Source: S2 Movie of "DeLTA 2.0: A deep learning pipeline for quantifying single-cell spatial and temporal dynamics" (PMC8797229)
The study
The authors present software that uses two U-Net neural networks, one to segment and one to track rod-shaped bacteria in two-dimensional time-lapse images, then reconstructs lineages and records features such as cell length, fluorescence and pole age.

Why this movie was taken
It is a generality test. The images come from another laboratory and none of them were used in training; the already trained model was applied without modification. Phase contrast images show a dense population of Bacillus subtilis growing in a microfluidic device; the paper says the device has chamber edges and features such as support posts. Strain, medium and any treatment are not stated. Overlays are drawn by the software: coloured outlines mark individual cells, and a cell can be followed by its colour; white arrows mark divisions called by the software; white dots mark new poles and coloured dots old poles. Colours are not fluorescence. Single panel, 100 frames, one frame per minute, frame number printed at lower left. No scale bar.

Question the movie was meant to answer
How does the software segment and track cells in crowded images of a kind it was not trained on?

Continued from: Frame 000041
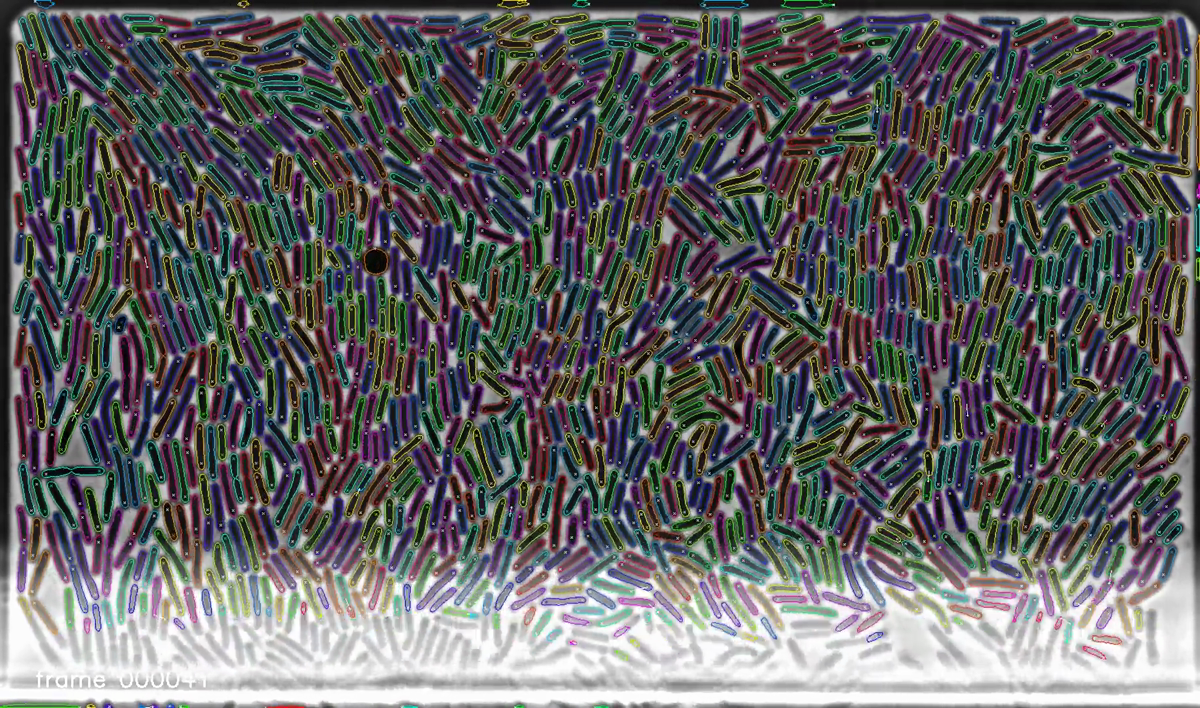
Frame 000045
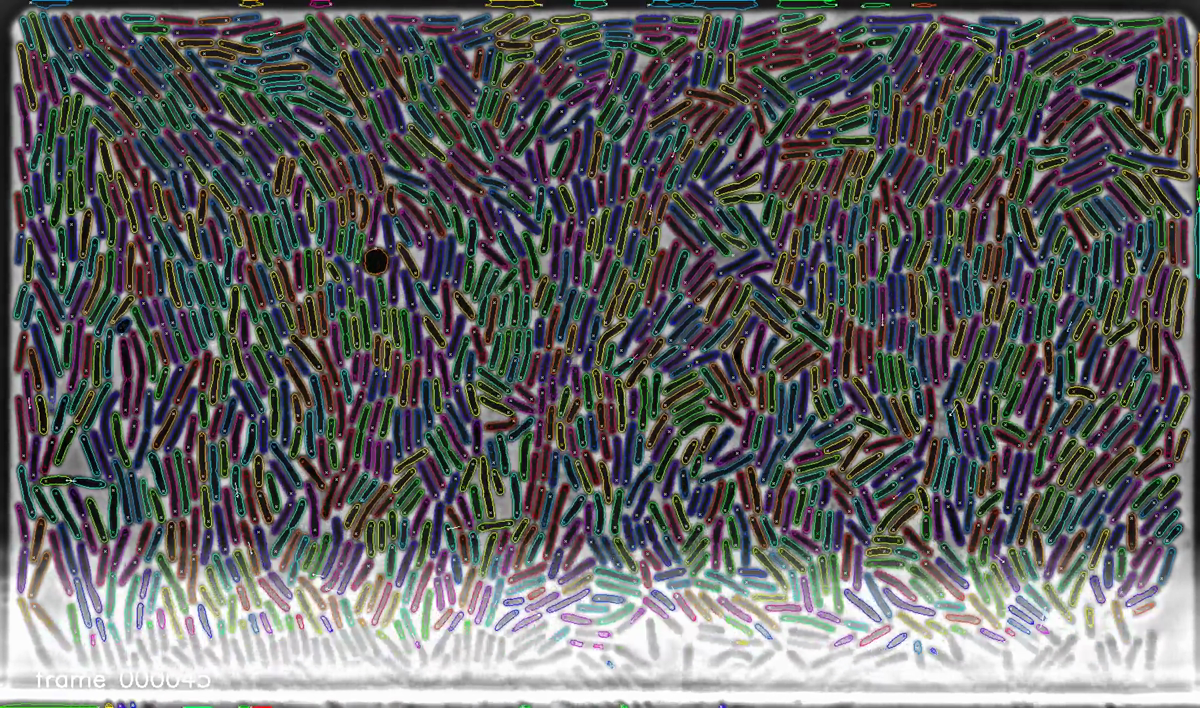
The sheet only partly refills its outlet before loosening again. The edge bay narrows as the rows behind press outward, and at clock frames 42 and 43 rods stand side by side next to it, pointing outward, but bright space remains beside them. By 45 that front is sparser, with gaps between its outermost rods. Escaping edge cells have probably outpaced, for a moment, the elongation that replaces them. The step from 44 to 45 is one of the doubled ones, so this loss was probably less abrupt than it looks. The other half keeps its dense outward-pointing comb, so the margin does not shed in step; rods there probably brace one another.

A few rows inward, the gap behind this front narrows as its flanking rods close in, whereas another, farther along the sheet on the post's side, stays open and drifts outward. Growth pressure therefore seems to close some voids and merely carry others, perhaps depending on how the bordering rods are jammed. Deep stacks barely shift, and scattered divisions still leave many daughters in line.

Some well-separated pale rods at the edge lack outlines too, so packing alone cannot explain detection loss; weak contrast against the bright background must contribute.

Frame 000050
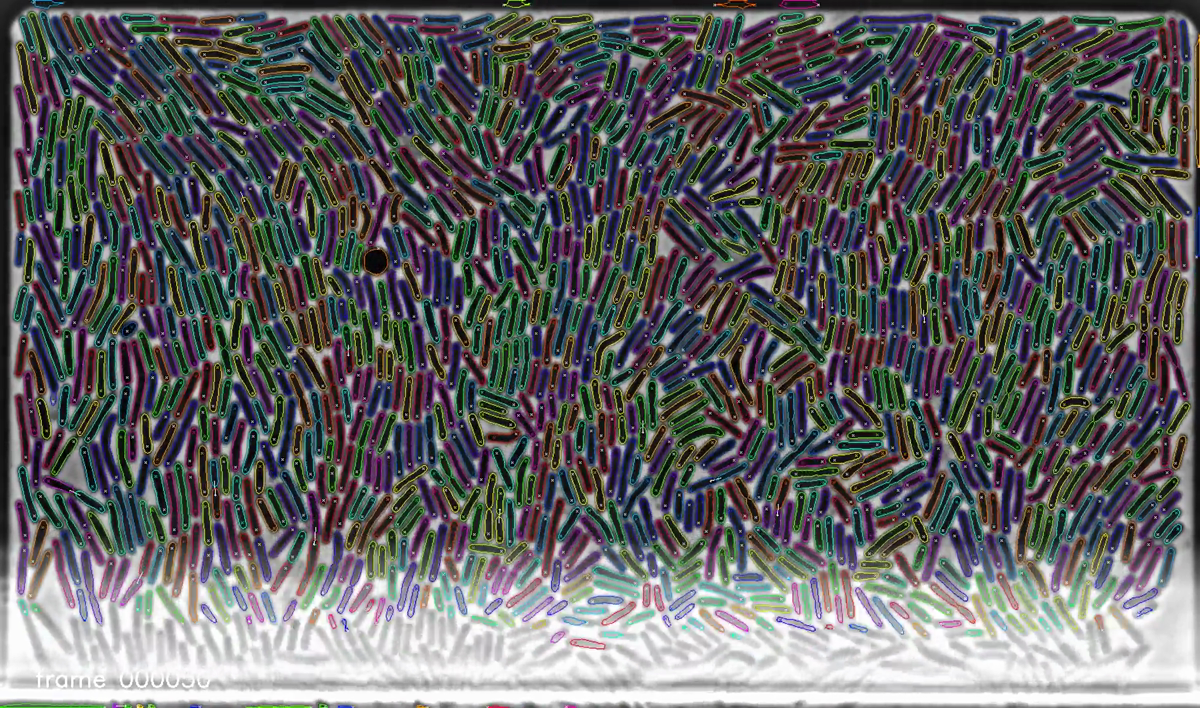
The sheet is refilling and tightening at its outlet. Between clock frames 45 and 46 the sparse half of the margin closes much of its open space, while the comb on the post's side stays crowded. In the same minute, rods close side by side into the drifting gap a few rows inward on the post's side. So that void was not simply carried out: growth pressure probably closed it once its flanking cells could slip. By the side wall, the crosswise rod bracing the older gap pivots toward the outlet around frame 47, yet the gap survives, so other contacts probably still prop it open. Deep stacks hardly move, and scattered divisions continue.

Outlines pull back along the whole open side at 46, in the sparse half as well as the dense one, as edge rods turn hazier; much of the reach returns by 50. A change across the whole chamber points to image contrast or focus. Packing matters locally as well: in the half away from the post, a compact outward-pointing bundle loses its outlines at 48 and 49 and regains them by 50, though its rods never leave, while looser neighbours keep theirs.

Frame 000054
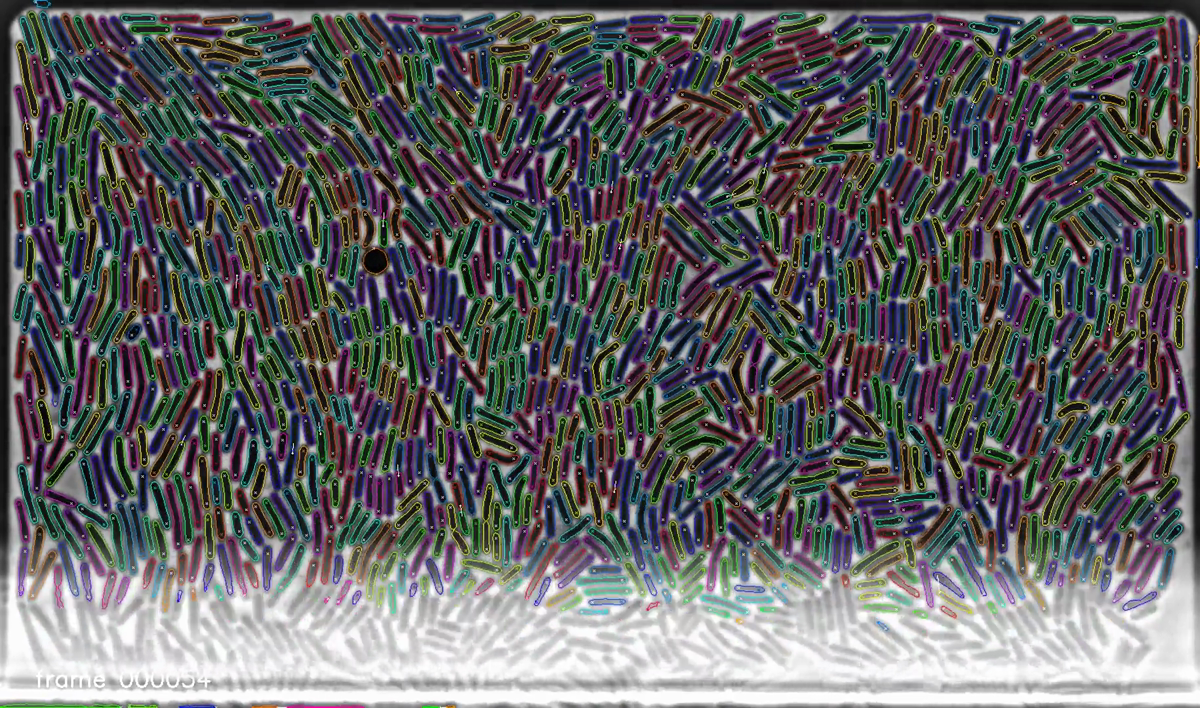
The sheet's outflow now makes its braced front lean over. On the post's side of the outlet, the comb of outward-pointing rods still stands at clock frame 51, then tilts progressively through 54 while staying crowded, with no lasting bay. Rods arriving from behind probably push the edge cells from one side as their outer ends meet resistance or drag, so they pivot instead of simply escaping. Bracing therefore delays rearrangement rather than preventing it.

Just inward, a small stack of outward-pointing rods drifts steadily toward the outlet behind a crosswise rod, which travels with it and barely turns. Push from a whole file seems to carry such a rod along. A nearby gap shrinks, while the side-wall gap persists. Divisions remain scattered.

In the other half, a compact bundle loses its outlines from frame 52 but stays visibly intact. Outlines also withdraw along the leaning front, so these are broken tracks, not departures or deaths.

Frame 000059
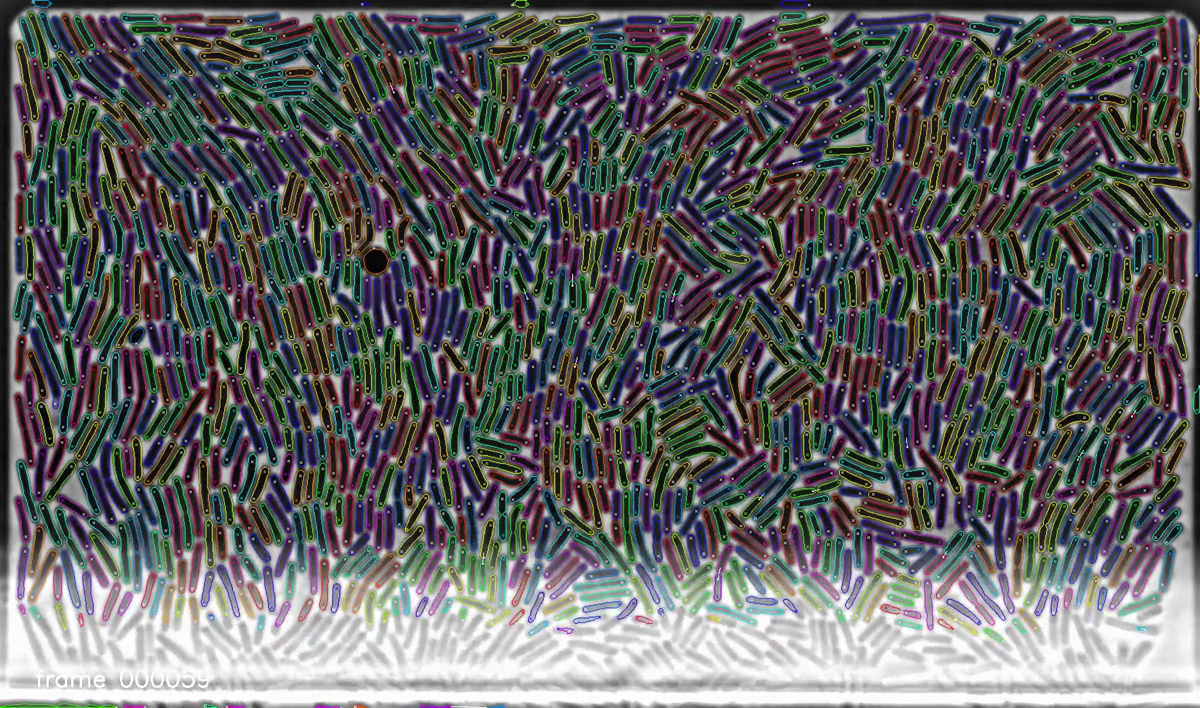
The sheet releases its leaning front and then rebuilds it. The edge on the post's side is still densely packed at clock frame 55, but by 56 it has loosened into spaced rods pointing different ways; it stays sparse at 57 and is crowded again by 58 and 59, many rods still tilted. The lean therefore probably preceded a collapse: once enough rods tilted, mutual bracing failed, edge cells escaped, and growth pressure fed replacements from behind.

Near the middle of the outlet, a stack of crosswise rods creeps outward without losing its parallel order, so local contacts can preserve alignment beside a reorganising edge. The strongly bent cell advances only slightly, again showing slower transport inside. Far from the outlet, a gap widens between misaligned rods, probably because neighbours turned unevenly. Scattered divisions continue.

Outlines reach farther outward at 56 along the entire edge, including stretches that did not loosen, as edge rods become crisper. Image contrast therefore probably contributes beyond packing; these are recovered detections, not new cells.

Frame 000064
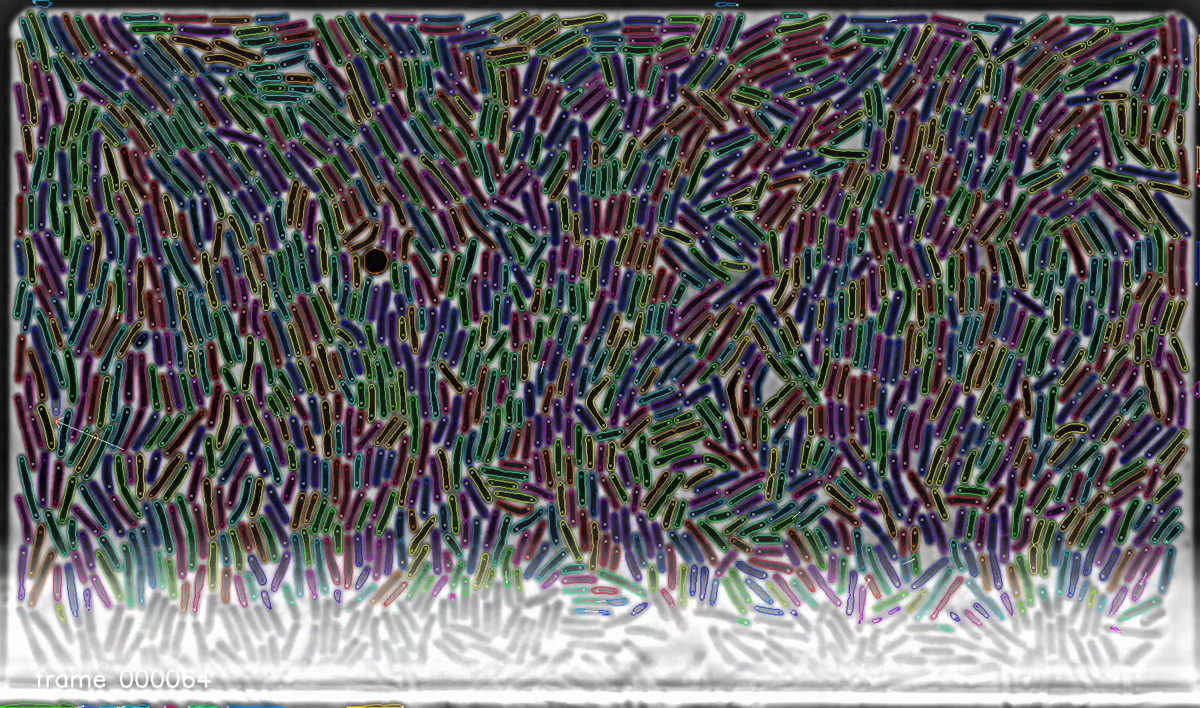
The sheet's two edge regions trade places again: the post's side tightens while the middle of the outlet opens. By clock frame 62 a bright bay interrupts the middle edge, and at 64 it is still open and no smaller. On the post's side, tilted rods give way to a crowded front with upright bundles. Edge escape and growth-driven resupply are probably set locally, by which rods still brace one another. The step from 62 to 63 is doubled throughout the sheet, so it probably spans two minutes.

Just inside the post, rods lean and curve around its inner face by 63 and 64, probably because cells pushed outward cannot displace it. Farther along the sheet, a grey gap between splaying rods widens over the same minutes with no visible loss of a cell, so local packing can open while the whole population grows.

Scattered divisions continue, but one call near the side wall at 64 links positions separated by several rods. Newly divided daughters should be adjacent, so this is almost certainly a tracking error, and the pole ages assigned there are unreliable.

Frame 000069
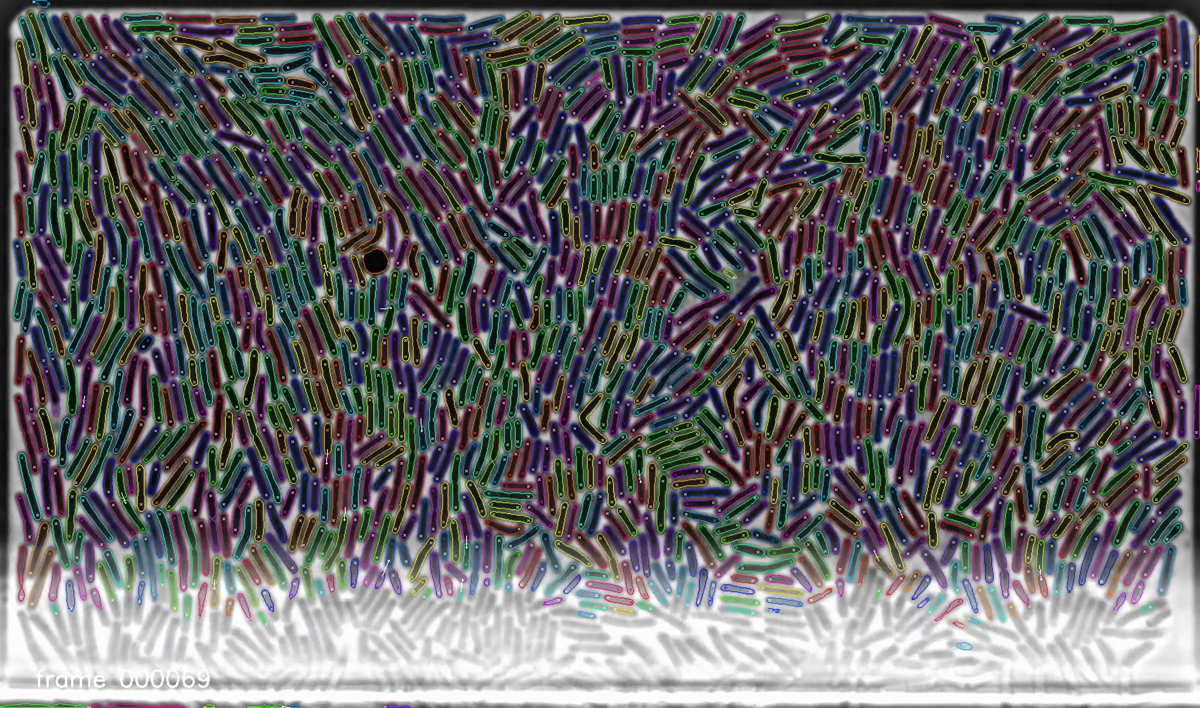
The sheet closes both openings left from the last interval. The grey gap between splaying rods is still open at clock frame 65 but collapses by 66 as a flanking rod swings into it. Elongation alone would be slow for that, so a bracing contact probably slipped and let stored growth pressure push neighbours in. The rods visibly fill the space without displacing a cell, which favours medium there. Deep voids near the far side wall persist, again suggesting that closure needs local slip as well as pressure.

At the middle of the outlet, the bay is widest at 65 and largely filled by 67, and rods beside it turn from outward-tilted to crosswise, forming a small parallel stack by 66 that lasts through 69. Edge crowding probably stops them from escaping end-first, so a push from behind rotates them. On the post's side the front stays packed and fans out. Scattered divisions continue, while outlines still end behind the pale crowded edge, breaking those lineages.

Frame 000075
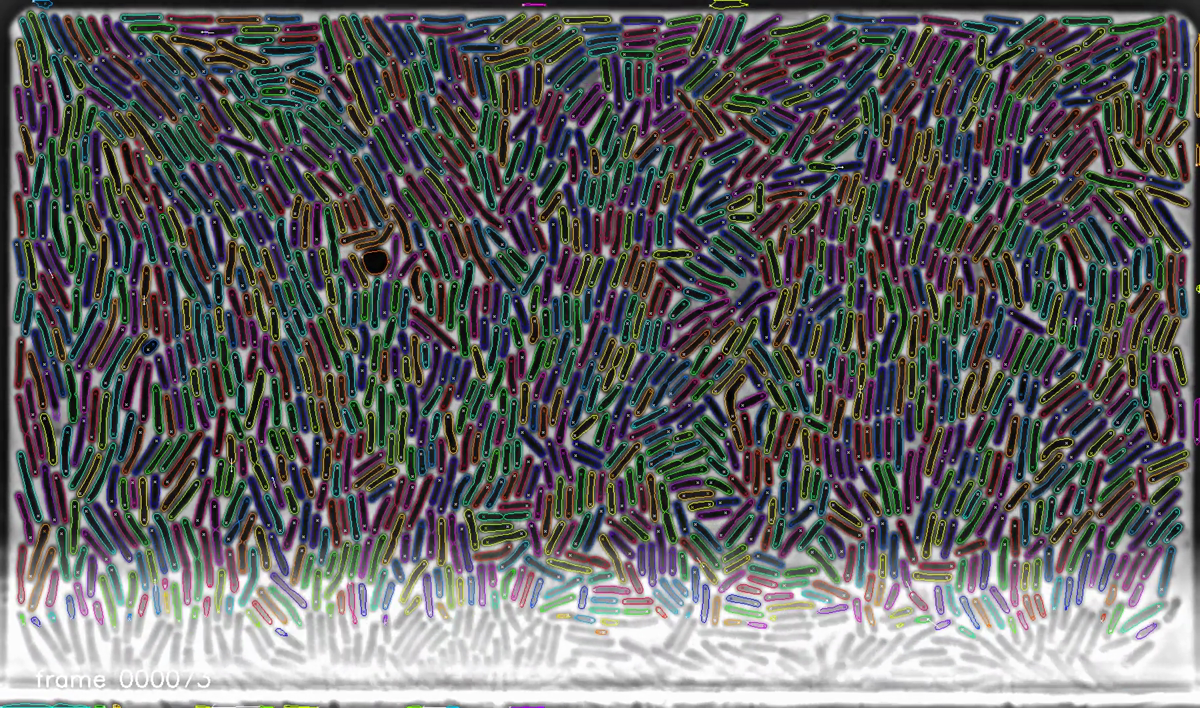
The sheet sheds part of its edge, then carries the rows behind outward. The packed front on the post's side persists at clock frame 70 but loosens over 71 and 72. Upright rods from behind then crowd the edge again by 73, so growth pressure probably refilled it quickly. The step from 71 to 72 is doubled across the sheet, so it probably spans two minutes. Just inward, a crosswise stack drifts steadily toward the outlet in parallel order, again showing that contact moves neighbours as a group.

Between the post and the middle of the outlet, a sharply V-shaped cell keeps its shape through 71, then resolves by 72 into separate rods meeting at an angle, with the software calling the division at the bend. A stiff wall rarely bends so sharply, so the V was probably two daughters hinged at a septum, with septation preceding the software's split. This supports division at the bend for the earlier V beyond the post too.

Outlines stand farther back at 70 and advance afterward: recovered detection, not births.

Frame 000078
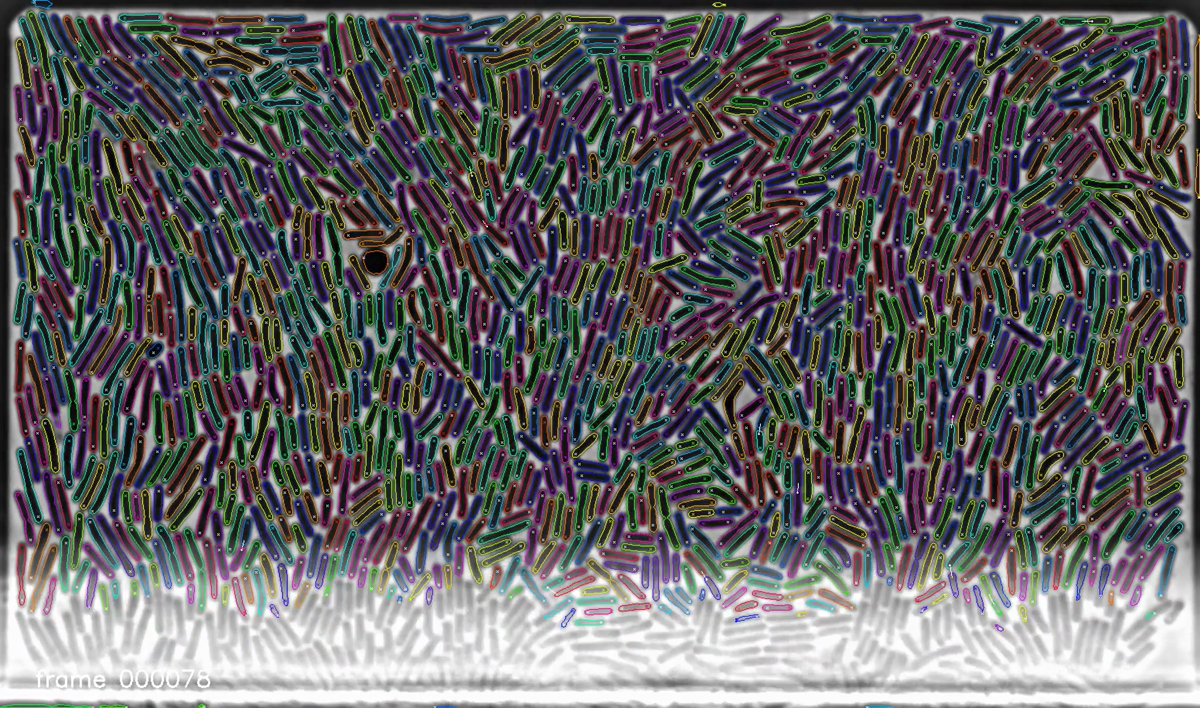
The sheet packs its edge tightly again while the rows behind keep feeding it. On the post's side, outward-pointing rods crowd side by side by clock frame 78. At the middle of the outlet, rods lie across the flow in a parallel stack, so both orientations can form a dense front. The edge is probably receiving cells faster than it sheds them.

A grey gap shows by frame 77 a rod length or two outward of the fixed post, and another opens against its flank where rods bend around it. Cells move outward while the post blocks direct supply from behind, so these may be sheltered pockets, though chance misfit is also possible. A small tilted stack nearer the edge travels almost twice as far as a long oblique rod close to the post, again fitting cumulative growth. Scattered divisions continue, but a division called at 75 in a slender, paler cell against the post is undone by 77, when one pinched outline covers it again.

Outlines withdraw abruptly along the edge between 77 and 78 although its rods remain. Both halves of the edge lose detection in the same minute as rods there turn hazier, so a change in image contrast probably broke those tracks together, without any synchronised loss of cells.

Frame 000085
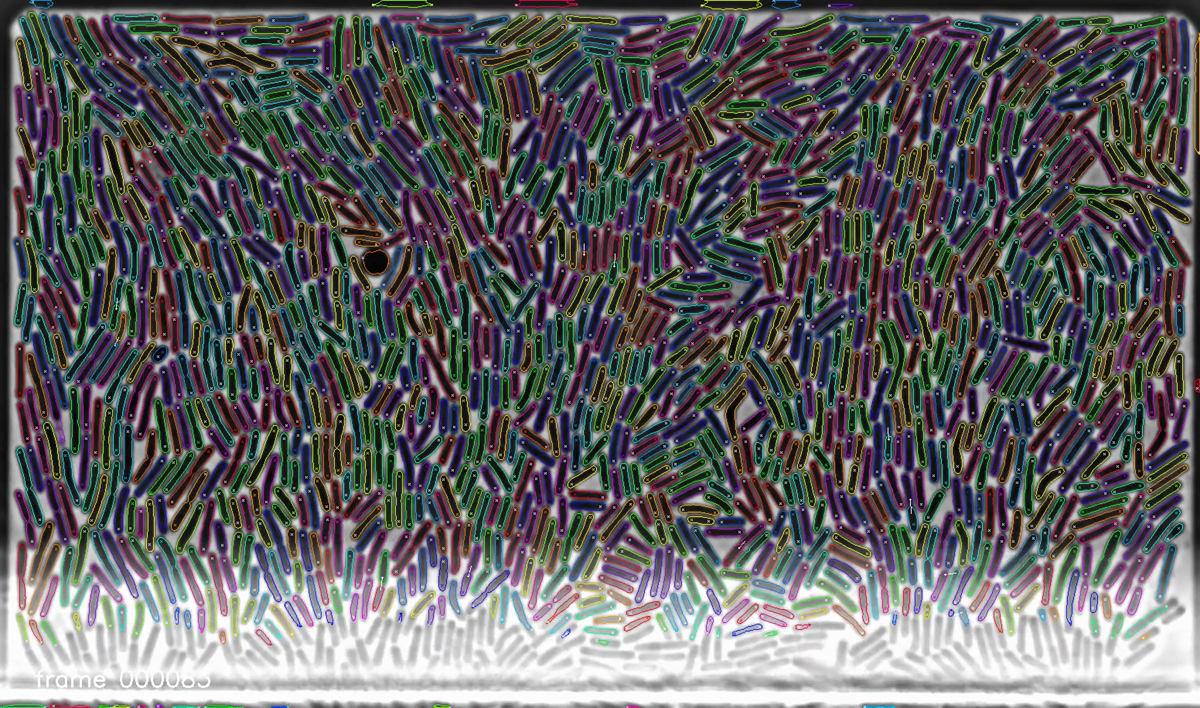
The sheet breaks its packed front and rebuilds it quickly. On the post's side, outward-pointing rods still crowd the edge at clock frame 79, but by 80 they have separated and bright spaces lie between them; the largest space closes by 81, across a step that probably covers two minutes, and upright rods remain crowded at 83. Outer cells probably escaped once bracing failed, and growth pressure then fed in the rows behind.

Toward the middle of the outlet, a crosswise stack near the edge gives way to oblique and outward-pointing rods. Lost support ahead probably let them turn or leave, although rods passing beneath the bright band are hard to follow. A triangular gap a few rows inward drifts outward and survives, so nearby shedding does not guarantee closure. Voids near the side wall and deep stacks change little. Divisions stay scattered, but the slender cell against the post is called divided again at 81 and outlined as one cell at 82, so that call was at least premature.

Outlines reach outward as the front loosens and still extend farther at 83 than at 78, despite renewed crowding, so packing only partly explains detection. These regained cells need not continue their earlier lineages.

